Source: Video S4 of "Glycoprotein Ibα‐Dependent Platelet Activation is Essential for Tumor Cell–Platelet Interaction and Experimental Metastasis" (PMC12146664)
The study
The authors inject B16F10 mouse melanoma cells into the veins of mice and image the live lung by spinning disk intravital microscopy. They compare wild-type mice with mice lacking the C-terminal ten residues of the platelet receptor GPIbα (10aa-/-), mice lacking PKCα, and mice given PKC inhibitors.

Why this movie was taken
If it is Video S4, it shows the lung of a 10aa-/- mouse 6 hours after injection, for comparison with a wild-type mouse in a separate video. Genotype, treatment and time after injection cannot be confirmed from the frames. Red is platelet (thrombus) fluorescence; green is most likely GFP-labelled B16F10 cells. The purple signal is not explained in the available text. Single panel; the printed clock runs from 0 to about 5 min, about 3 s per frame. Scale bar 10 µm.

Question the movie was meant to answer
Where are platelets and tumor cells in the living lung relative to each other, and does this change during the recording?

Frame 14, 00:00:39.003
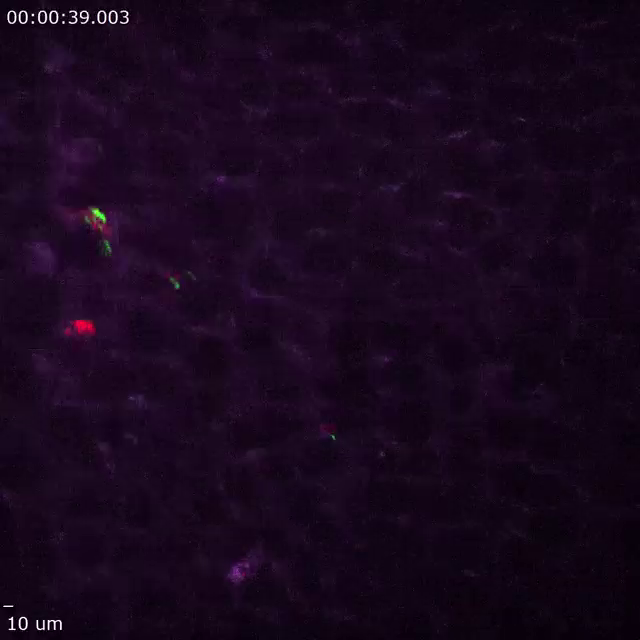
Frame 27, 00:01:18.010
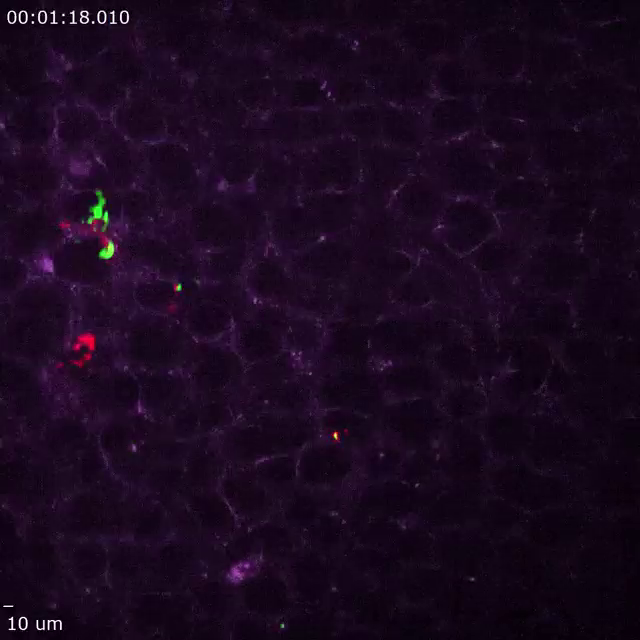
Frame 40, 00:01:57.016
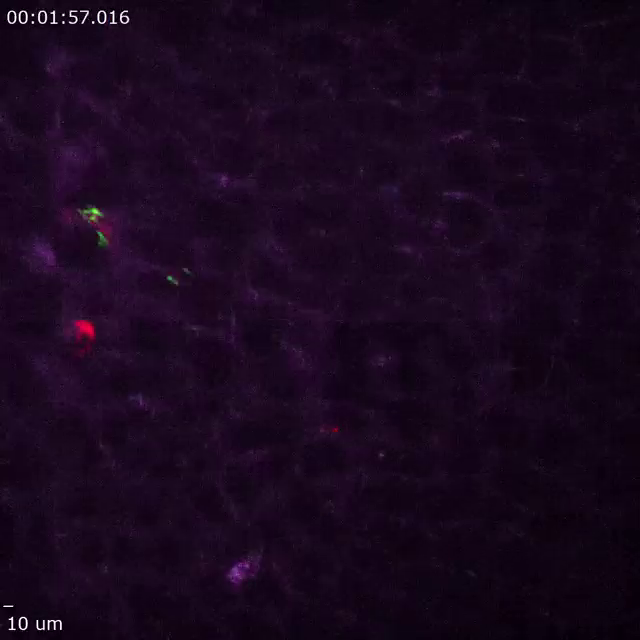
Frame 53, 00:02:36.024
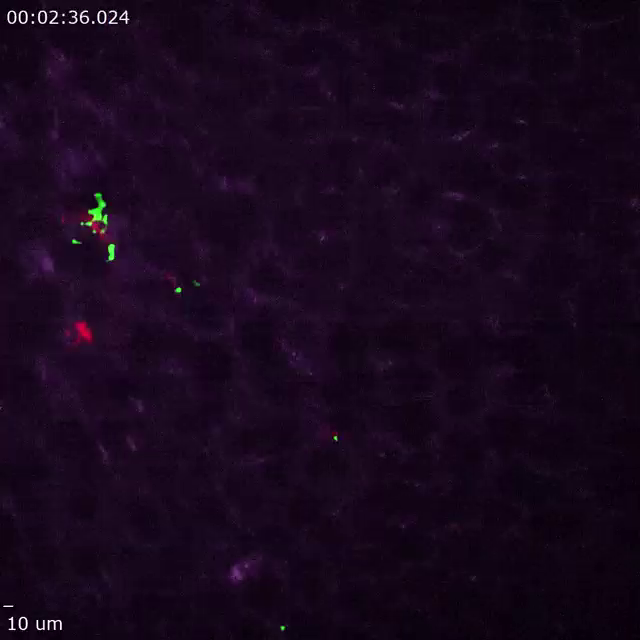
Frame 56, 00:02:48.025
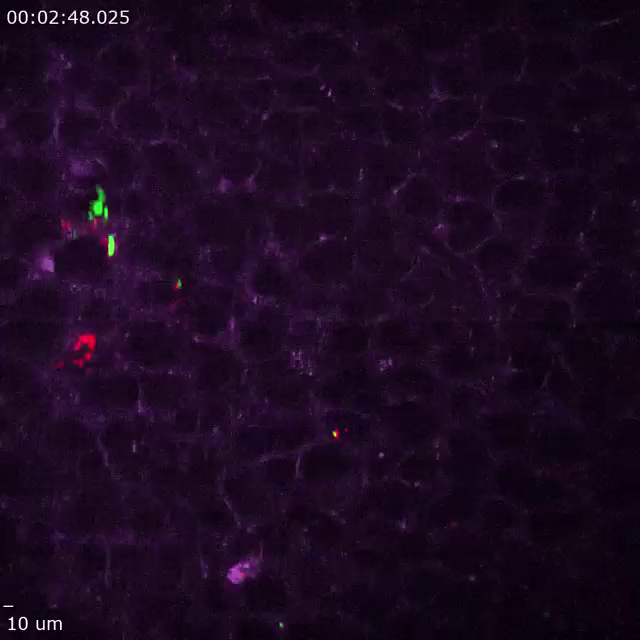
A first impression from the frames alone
A lodged tumor body loses its hook and becomes a rod in about a minute, while the upper body keeps its form. Seen: the lower body is a broad hook curving round the airspace margin in frames 9, 15, 20 and 23. It is a comma or teardrop in frames 27-37 and a narrow rod from about frame 48 to the end, with only a small residual notch in frames 71 and 99. The upper body has matching lobes before and after. Known: breathing changes reverse within seconds, but this one does not. Inference: the cell may have withdrawn or recoiled a process, slipped along its capillary, or been pulled by the contracting platelet strand at its top. About 10 µm in a minute is fast for crawling, so a passive mechanical cause is plausible. A slow local tilt or focus drift remains the main rival, because the nearby fleck and the small-site GFP spot also change in matched views.

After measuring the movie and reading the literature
One lodged green body loses its side arm
In one movie of a live mouse lung, one of the two larger green bodies (probably a melanoma cell or cell fragment) stuck beside an air sac lost a roughly 10-micrometre side arm from view over about one and a half minutes while the surrounding lung tissue stayed in place; whether the arm was pulled in or slipped out of the focal plane was not tested.

The tests that would separate retraction from slip (volume imaging, unsaturated signal, a vessel tracer, a cell marker) cannot be run on this movie. What follows concerns one event in one of the two larger green bodies.

The field appears to be the one printed as the 10aa-/- example in Fig 3K, so the Video S4 label is very likely right: melanoma-injected lung, six hours on. Breathing moves tissue through focus, so I compared only 28 frames in which the upper green body matched. There the lower body is a hook about 18 µm wide, narrows from about frame 15-25, is a 6 µm rod by frames 48-54, and then broadens to 8-10 µm. Its right edge stays within 2 µm while the left edge moves 10-12 µm, at 6-8 µm per minute. Overlap with its early outline falls to 0.41, from 0.82 among early frames. The first reader's observation holds, with a slower course and partial recovery.

Field-wide drift is unlikely: 8 of 9 surrounding tiles moved 0.3 px or less and a distant bright cell moved 0.9. The hook outline is not recovered at any breathing phase after frame 40 (best 0.53).

Other measurements weaken the reading that the body alone changed. The fleck across the airspace goes from nearly absent to clear, and the upper body's right lobe shrinks modestly. Without breathing matching, the upper body's overlap falls as much as the lower's. Over all phases the lower body's largest area falls less than in matched frames, and widths up to 16 px still occur. Half the green signal leaves the plane, and saturation prevents a volume check.

I therefore put withdrawal of the arm, active or passive, at about 50%, and a local slip or tilt out of the plane at about 35%. Pulling by the platelet strand is weak: red signal is inconsistent and the arm moves sideways. Whether the body is a whole tumor cell, a fragment or a host cell carrying green protein is unknown.

None of 15 objects in three movies at the same rate does this, though those fields are steadier. In one of five movies a rod-like body turns toward a hook-shaped neighbour, a different event.

In the passages found, the paper reports platelet fluorescence, not tumor cell shape in vivo. The nearest paper opened finds arrested tumor cells in the lung largely immobile; bleb retraction in confined melanoma cells is known in vitro. What remains new is a single unreplicated outline change, of modest interest.

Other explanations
1. Arm slips, rotates or tilts locally out of the optical plane (about 35%). For: green sum halves then partly recovers; fleck enters the plane and right lobe shrinks over the same period; the outline already changes with breathing depth. Against: hook outline at most 0.53 after f40 in any phase; airspace margin fixed. Breathing may not sample deep enough to exclude it.
2. Platelet strand pulls the body (about 10%). For: strand meets its top; red sum about 8,400-9,600 in f32, f39, f46 and f48 against 3,000-6,100 before. Against: f44 is 1,700, later values vary 3,300-7,800, and the arm moves sideways, not up the strand.
3. Field-wide focus drift (about 5%). Against: 8 of 9 tiles within 0.3 px, correlations 0.95-0.99, main upper body kept. For: the distant purple cell moved 0.9 px; unmatched upper IoU falls.
Identity is a separate question: tumor fragment or host cell carrying GFP is not excluded (no marker). Dying-cell shrinkage is weak: area partly recovers and GFP stays bright, but saturation limits this.

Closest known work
Nearest opened: PMC8811052: breast tumor cells in the live mouse lung are arrested, do not migrate from where they lodge and are largely immobile. Same: arrested cells in live lung. Differs: position over hours, other cell type; no minute-scale shape measure in the passages read. What is left as new: one B16F10-movie body changing outline in place within about 1.5 min, n=1.
PMC8849286 (opened): B16F10 in live lung, static cells lodged in capillaries; about NK killing, no arm loss in passages read.
PMC5333841 (opened): real-time imaging of B16-D5 arrest, counts and cluster size at 0 and 1 h; no shape dynamics in passages read.
PMC12338549 (opened): blebs of confined melanoma cells in vitro, retraction typically rapid; a known behaviour that could explain this.
PMC4726408 (opening only): melanoma deformability aids extravasation in zebrafish.
Recalled only, not found: B16 fragments (cytoplasts) in lung capillaries.

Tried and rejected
Breathing as sole cause: change persists in 28 matched frames. Hook at other depths sampled by breathing: not found after f40. Field drift or airspace widening: margin and septa fixed. Repeated consecutive frames: none. Green totals as mass loss: unusable, saturated. Platelet pull from red sum: inconsistent between frames. A check IoU for the main movie mixes breathing phases and may overlap neighbouring objects; the matched a check values are preferred, but its upper-body fall is reported as evidence against. s004 and s007 differ in frame rate, focus and cell arrival, so they are qualitative only.

